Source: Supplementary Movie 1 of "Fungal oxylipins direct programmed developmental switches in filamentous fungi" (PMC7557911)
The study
The authors ask whether oxylipins, oxygenated fatty acids that the fungus makes itself, act as signals in the growth and development of filamentous fungi. They add purified oxylipins dissolved in ethanol to spores or hyphae of Aspergillus fumigatus and other fungi and follow individual hyphae by time-lapse microscopy.

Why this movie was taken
It is the solvent control. Wild-type A. fumigatus strain Af293 grows in glucose minimal medium (GMM) containing ethanol (EtOH) only, with no added oxylipin, at 37 °C; a companion movie shows the same strain with an added oxylipin. Single panel, phase contrast with a 20x objective, no fluorescent marker. The methods describe small microfluidic wells for this assay. Filming covers about 15 to 20 h after inoculation; the printed clock counts from the start of filming, 0.009 to 5.013 h. The methods give one image every 15 min, but the file seems to hold more distinct frames, so the interval is uncertain. Scale bar 50 µm.

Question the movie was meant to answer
How does a germinated wild-type fungus grow and change shape over five hours without added oxylipin?

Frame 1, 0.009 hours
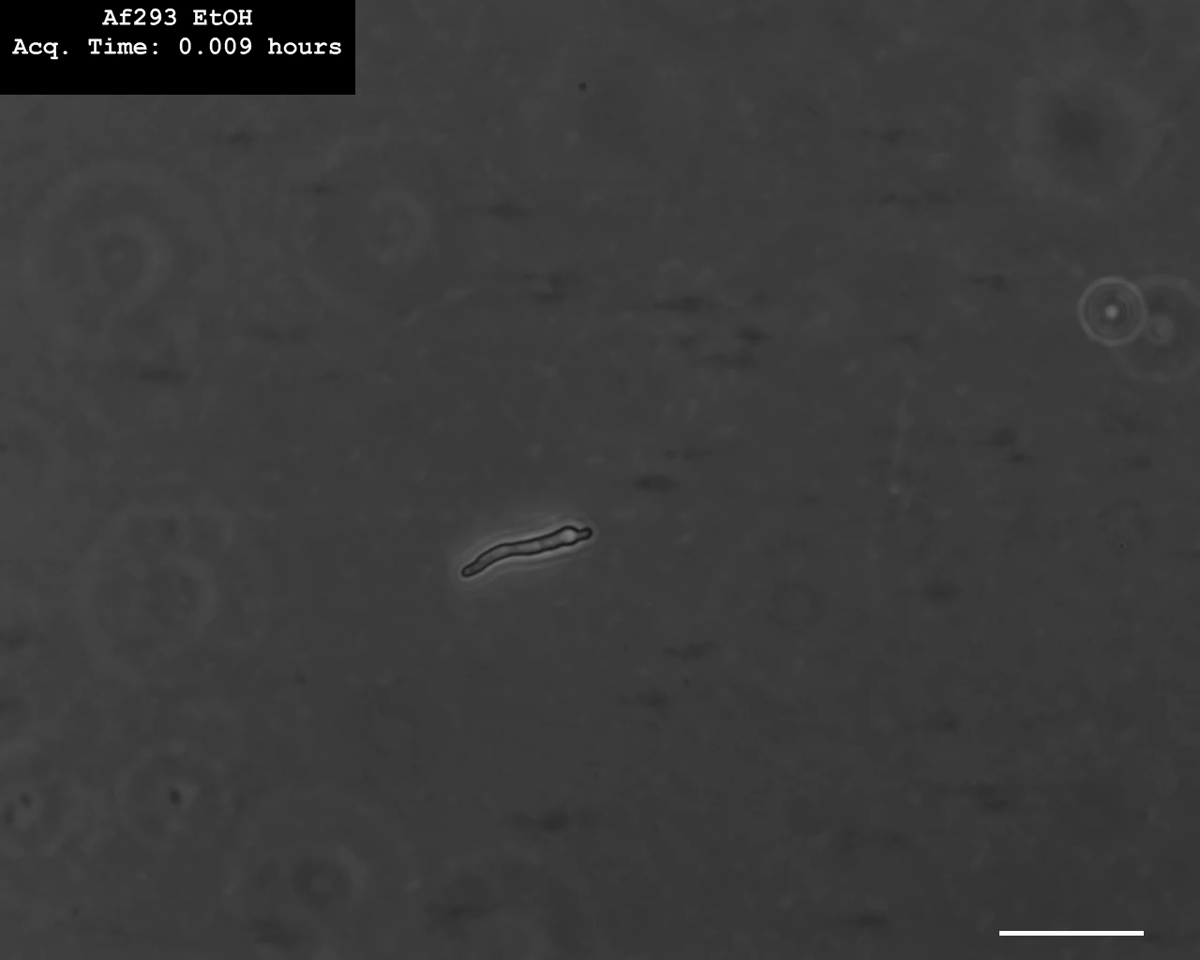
The system is a single *Aspergillus fumigatus* germling, a young fungus that has grown out of one asexual spore (conidium). In work on this and related fungi, a germinating conidium takes up water, swells evenly, then picks a polarity site and pushes out a germ tube. Turgor drives the tube forward, while microtubules and actin deliver vesicles carrying membrane and wall-building enzymes, such as chitin and glucan synthases, to the tip. New wall is soft only at the apex and stiffens behind it, so the cell lengthens without widening. Later, septa divide the hypha and new tips set up as branches. The oxylipin question bears on where and how often such tips form; this ethanol control shows the baseline.

About 15 h after inoculation, the germling is already polarized. It measures roughly 45–50 µm end to end and about 4 µm across. The slightly swollen, bright part near one end is probably the original conidium. From it the main germ tube runs about 35–40 µm, while a stub of only some 5 µm projects opposite, probably a second germ tube started later. No lateral branch is visible. Paler patches inside may be vacuoles, but phase contrast cannot identify them or establish whether a septum has formed. Growth itself cannot be judged from one frame.

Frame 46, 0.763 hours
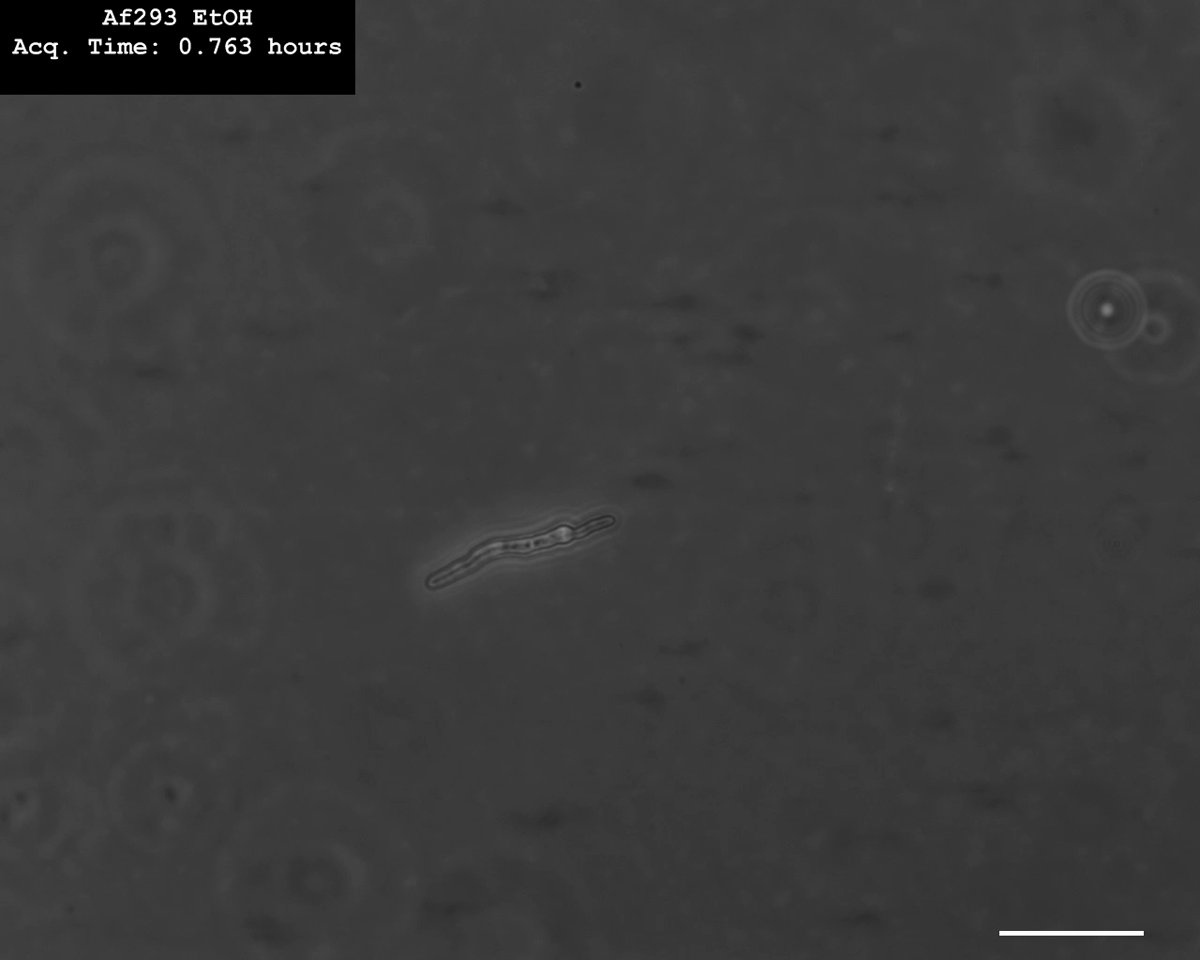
The germling is now extending from both ends at once. Over 45 minutes it has lengthened from about 47 to 69 µm. Measured from the swollen spore body, the main germ tube and the former stub each gained about 11 µm, roughly 15 µm/h per tip, in fairly even steps. This supports the earlier reading: the bulge is the conidium, and the stub is a second germ tube, now almost 20 µm long. In other A. fumigatus cultures, most conidia likewise make two or more germ tubes by 16 h [PMC7825634].

The older bends persist while nearly straight, similarly narrow tube is added beyond them, which fits wall insertion at the apices rather than stretching along the cell. The matched rates suggest that both tips are receiving enough vesicles and wall-building enzymes, so the older tip is not visibly suppressing the younger one. Ethanol alone has not stopped growth.

No lateral branch has appeared. A focus change has altered the contrast, so the dark spots in the older part cannot be named. One feature does stay put: a narrow pale band crosses the main tube about 12 µm from the conidium, with dark spots on either side. It is probably the first septum, although an unstained wall cannot be proved.

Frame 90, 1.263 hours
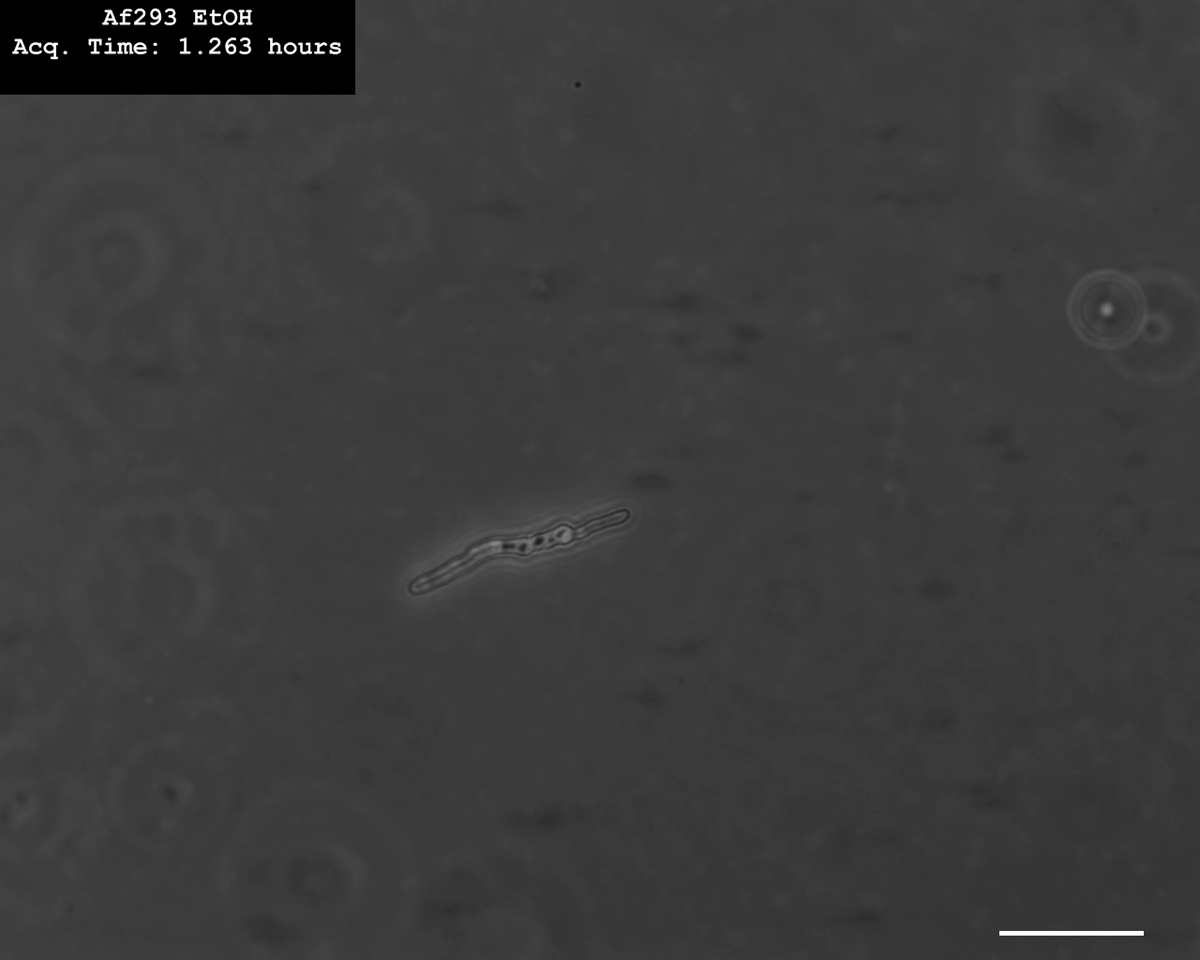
The germling continues to grow at both tips, now spanning about 81 µm, up from 69 µm half an hour earlier. The main tube gained about 6 µm and the second about 5.5 µm, or 11–12 µm/h each. That is slightly below the earlier 15 µm/h, but the difference is near measurement error over so short a window. Near-equal advance still fits two comparably supplied apices, with neither tip dominant. The conidium has stayed in place and the older bends persist, as expected if wall is added only at the ends.

The older section is changing inside: its small dark spots have become larger and more distinct, have rearranged, and one now lies within the conidium. Because they persist and shift while both outer tube stretches lack them, focus alone is a weaker explanation. They are probably vacuoles, which in other A. fumigatus hyphae enlarge in older compartments and are usually absent from tips [PMC7345704], but lipid bodies or nuclei cannot be excluded here.

No branch is visible. The two largest dark bodies at first lay one on each side of the pale cross-band, and the band stayed about 12 µm from the conidium while they rearranged. That strengthens the reading of a septum between them.

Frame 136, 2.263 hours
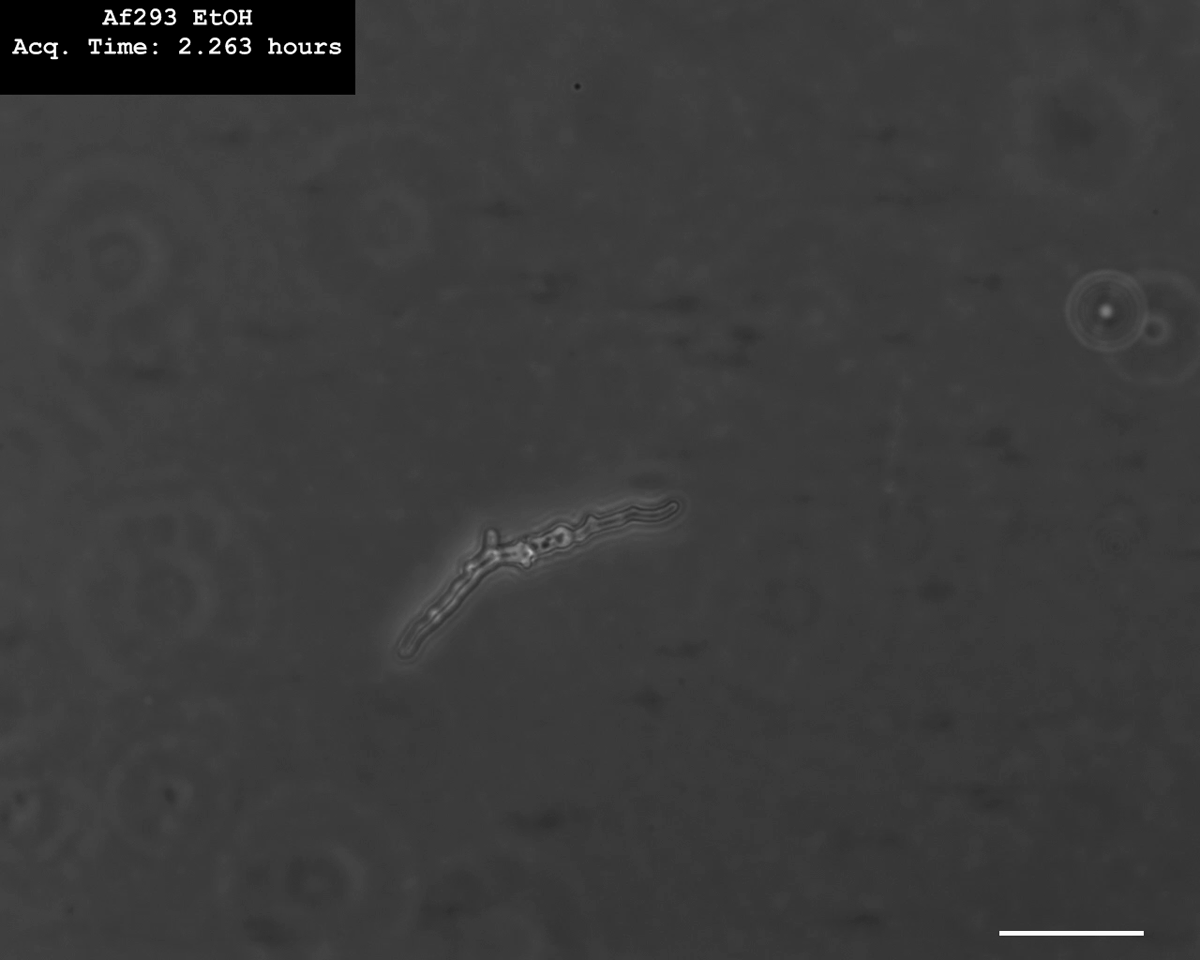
The germling has begun branching. Several new polarity sites have opened behind the growing tips, all in older tube near the conidium. Three small bulges were already present within 15 minutes: one just beyond the main tube's bend, one between bend and conidium, and one on the second tube close to the spore. A fourth, at the bend itself, appeared about 15 minutes later yet overtook them and is now a distinct branch about 6–7 µm long, so the first site to open is not the first to elongate. At each, the stiffened wall was probably loosened locally and vesicle delivery redirected there.

The bulge between bend and conidium sits right beside the cross-band, which has sharpened into a bright line spanning the tube. Septum formation and branching are closely associated in A. fumigatus [PMC10174577], so a septum probably marked this site.

Both original tips kept advancing, taking the germling to about 115–120 µm. The main tube gained some 15 µm and the second about 20 µm. Only the second clearly sped up, so their rates no longer match, and branching has not starved either tip.

The straight outer main tube also swung by about 20° away from the branching side. Wall expansion on that side could cause this, as could drag or detachment. The older bends are therefore not fixed, as I had suggested.

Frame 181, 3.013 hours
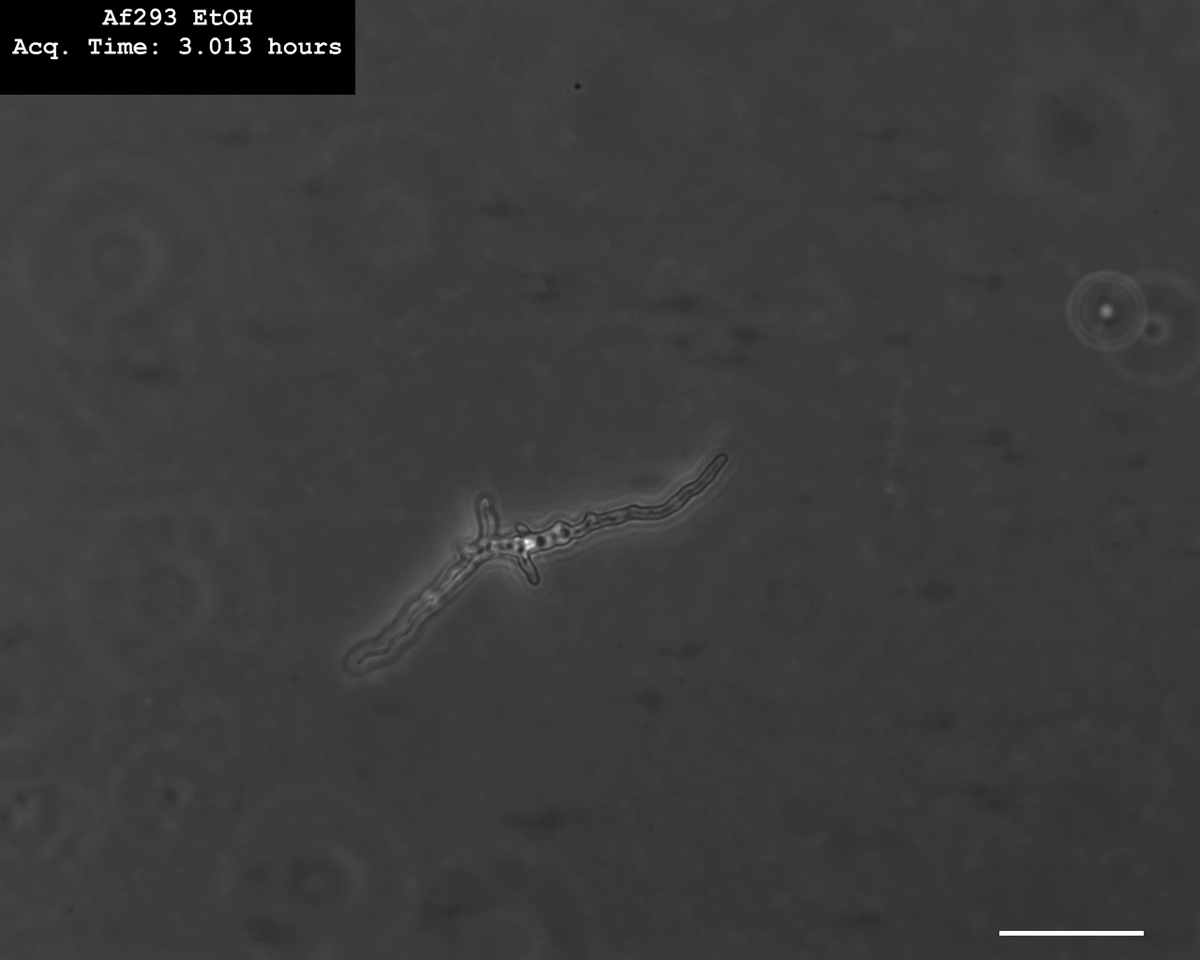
The colony is shifting from two growing ends to at least four. At the main tube's bend, the branch has grown from about 7 to 16 µm. The bump beside the probable septum, between bend and conidium, has lengthened steadily into a second branch of about 10 µm on the opposite side. Another small bump has appeared straight across the tube from it, so two new apices now flank the same septum. The bumps on the second tube and just beyond the bend, both present for about 1.5 h, have barely changed, so not every initiated site quickly becomes a branch.

Both original tips have also sped up: the main tube gained roughly 15 µm and the second about 20 µm, or 20 and 27 µm/h, for about 150 µm end to end. Total extension therefore rose with tip number, probably because the longer hypha supplies more vesicles. The second tip turned early, then grew straight, suggesting its vesicle supply centre shifted off-axis.

Dark spots now extend farther into both tubes, consistent with spreading vacuoles. The main tube swung back slightly, which weakens a simple, lasting push by wall expansion on the opposite side and leaves drag or loose attachment plausible.

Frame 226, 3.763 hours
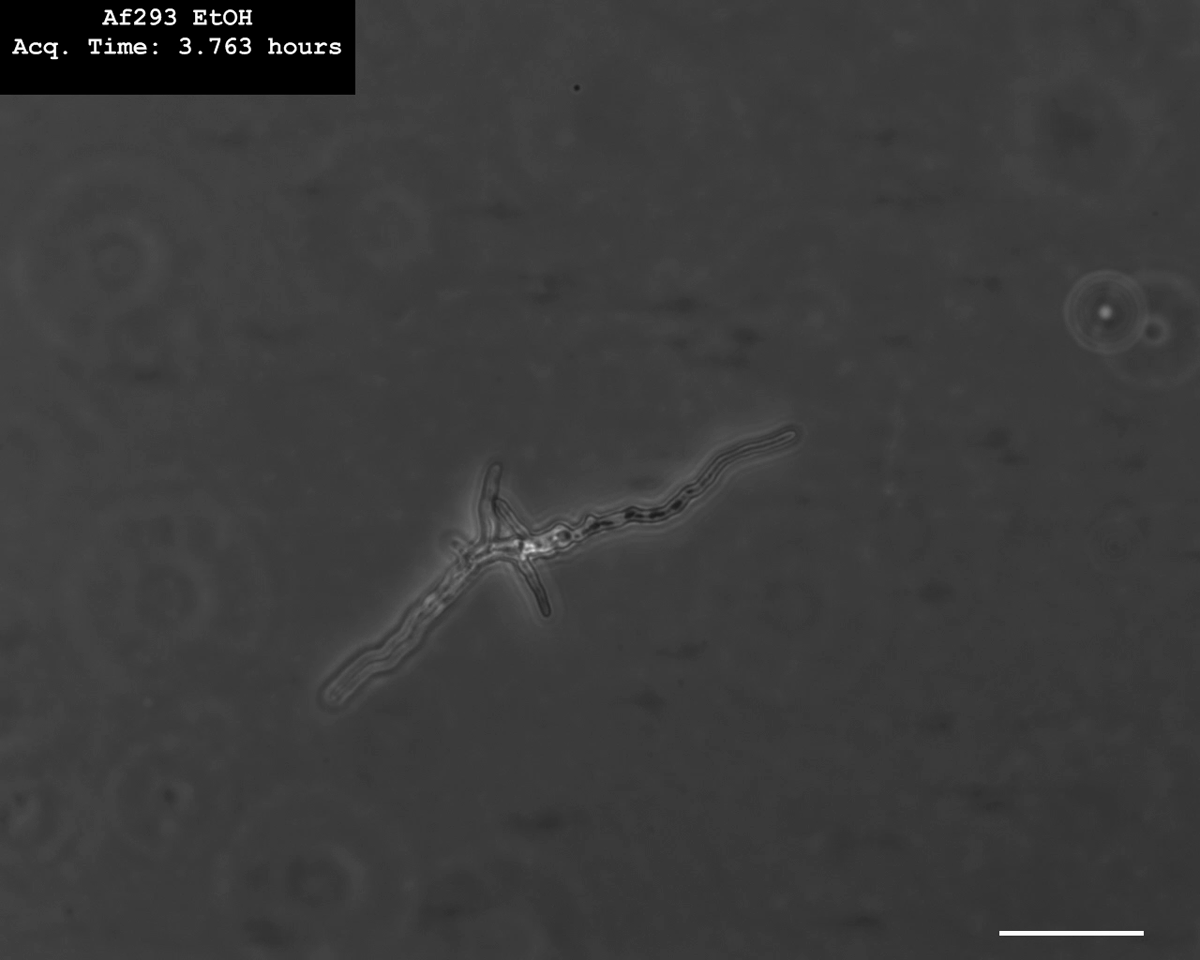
The colony is now elongating from five clear tips, and its total growth is rising again. The bump opposite the second branch, left undecided last time, crept for about 15 minutes and then lengthened fast to roughly 17 µm. This lag probably reflects assembly of a stable vesicle supply at the new apex. The branch at the bend and the second branch each gained 11–12 µm. Summed extension is about 75–80 µm in 45 minutes, against roughly 50 before.

The tips are not equal: the second tube reached about 34 µm/h while the main tube held near 18 µm/h, so the younger germ tube now leads. The new branch meets or crosses the bend branch, but contact or fusion cannot be judged. Just beyond the bend, the bump that opened with the first bulges and then hardly grew is now lengthening out of focus, to about 8 µm. That site was dormant for nearly two hours rather than abandoned, while the second tube's bump remains stalled.

Dark bodies in the second tube have become larger and elongated, staying well behind its fast tip, which suits merging or stretching vacuoles that fill older hypha while cytoplasm serves the apex.

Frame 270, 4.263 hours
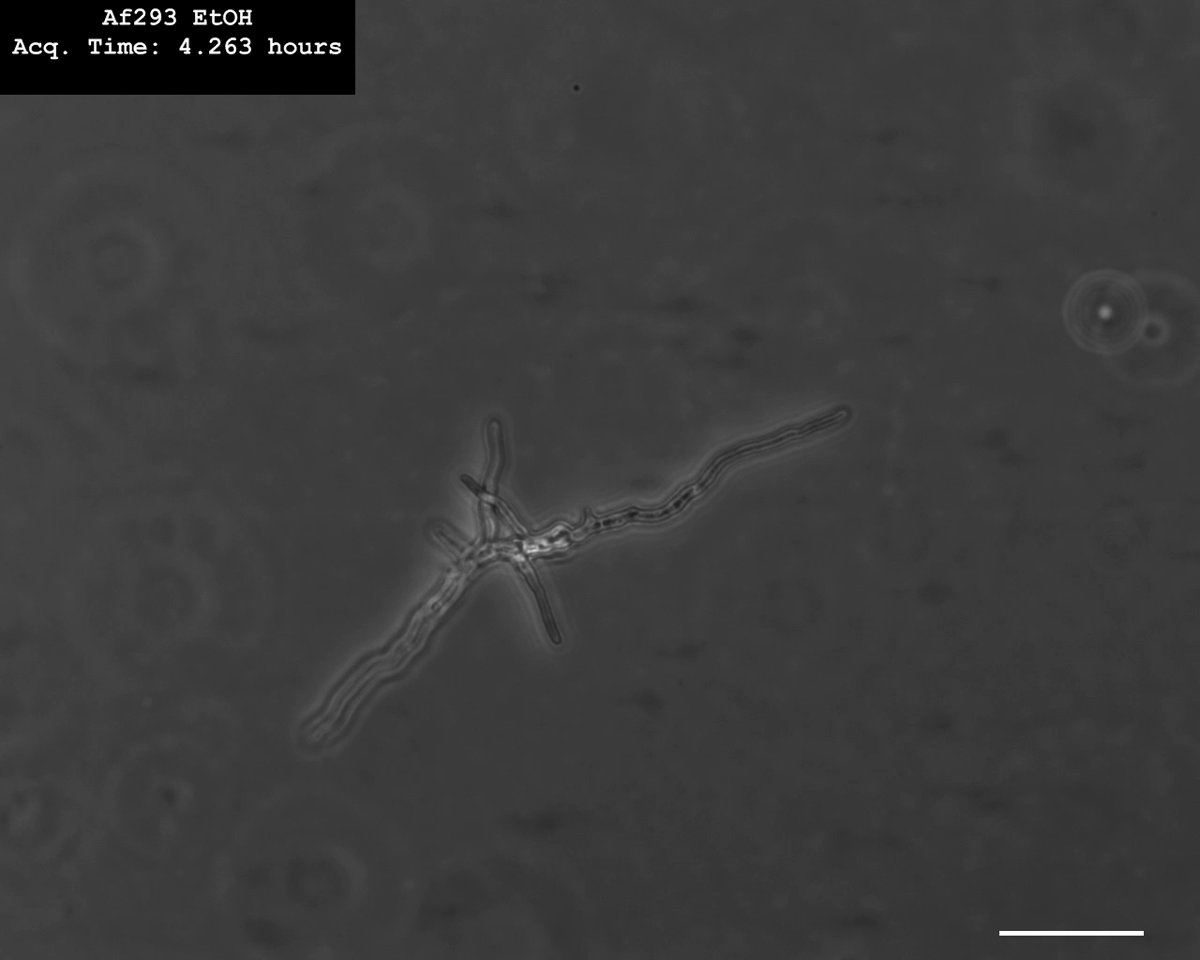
The colony is adding tips and partitions while its existing tips keep growing, so extension is still accelerating. The summed gain is about 80 µm in 30 minutes, as much as in the previous 45. The second tube gained about 19 µm (near 39 µm/h), and the main tube sped up to roughly 14 µm, though its blurred tip makes this approximate. The three established branches each added 10–15 µm, so new apices are not yet visibly drawing on a fixed supply of vesicles.

A sharp bright band now crosses the second tube about 50 µm from the conidium and a similar distance behind the tip. It was absent half an hour ago, appeared within 15 minutes and has stayed put, just where the dark bodies end. It is probably a new septum closing off a vacuolated older compartment.

The branch that met the bend branch emerged beyond it and kept elongating. They probably lie at different depths; passage argues against an arresting tip fusion. The formerly dormant bump past the bend is now a clear sixth tip. In the last 15 minutes, the second tube's stalled bump also narrowed into a peg. A faint line beside the second tube may be a further hypha out of focus.

Dark bodies in the second tube now look smaller and more beaded, which weakens my one-way merging idea: vacuoles may also divide or reshape, although focus contributes.

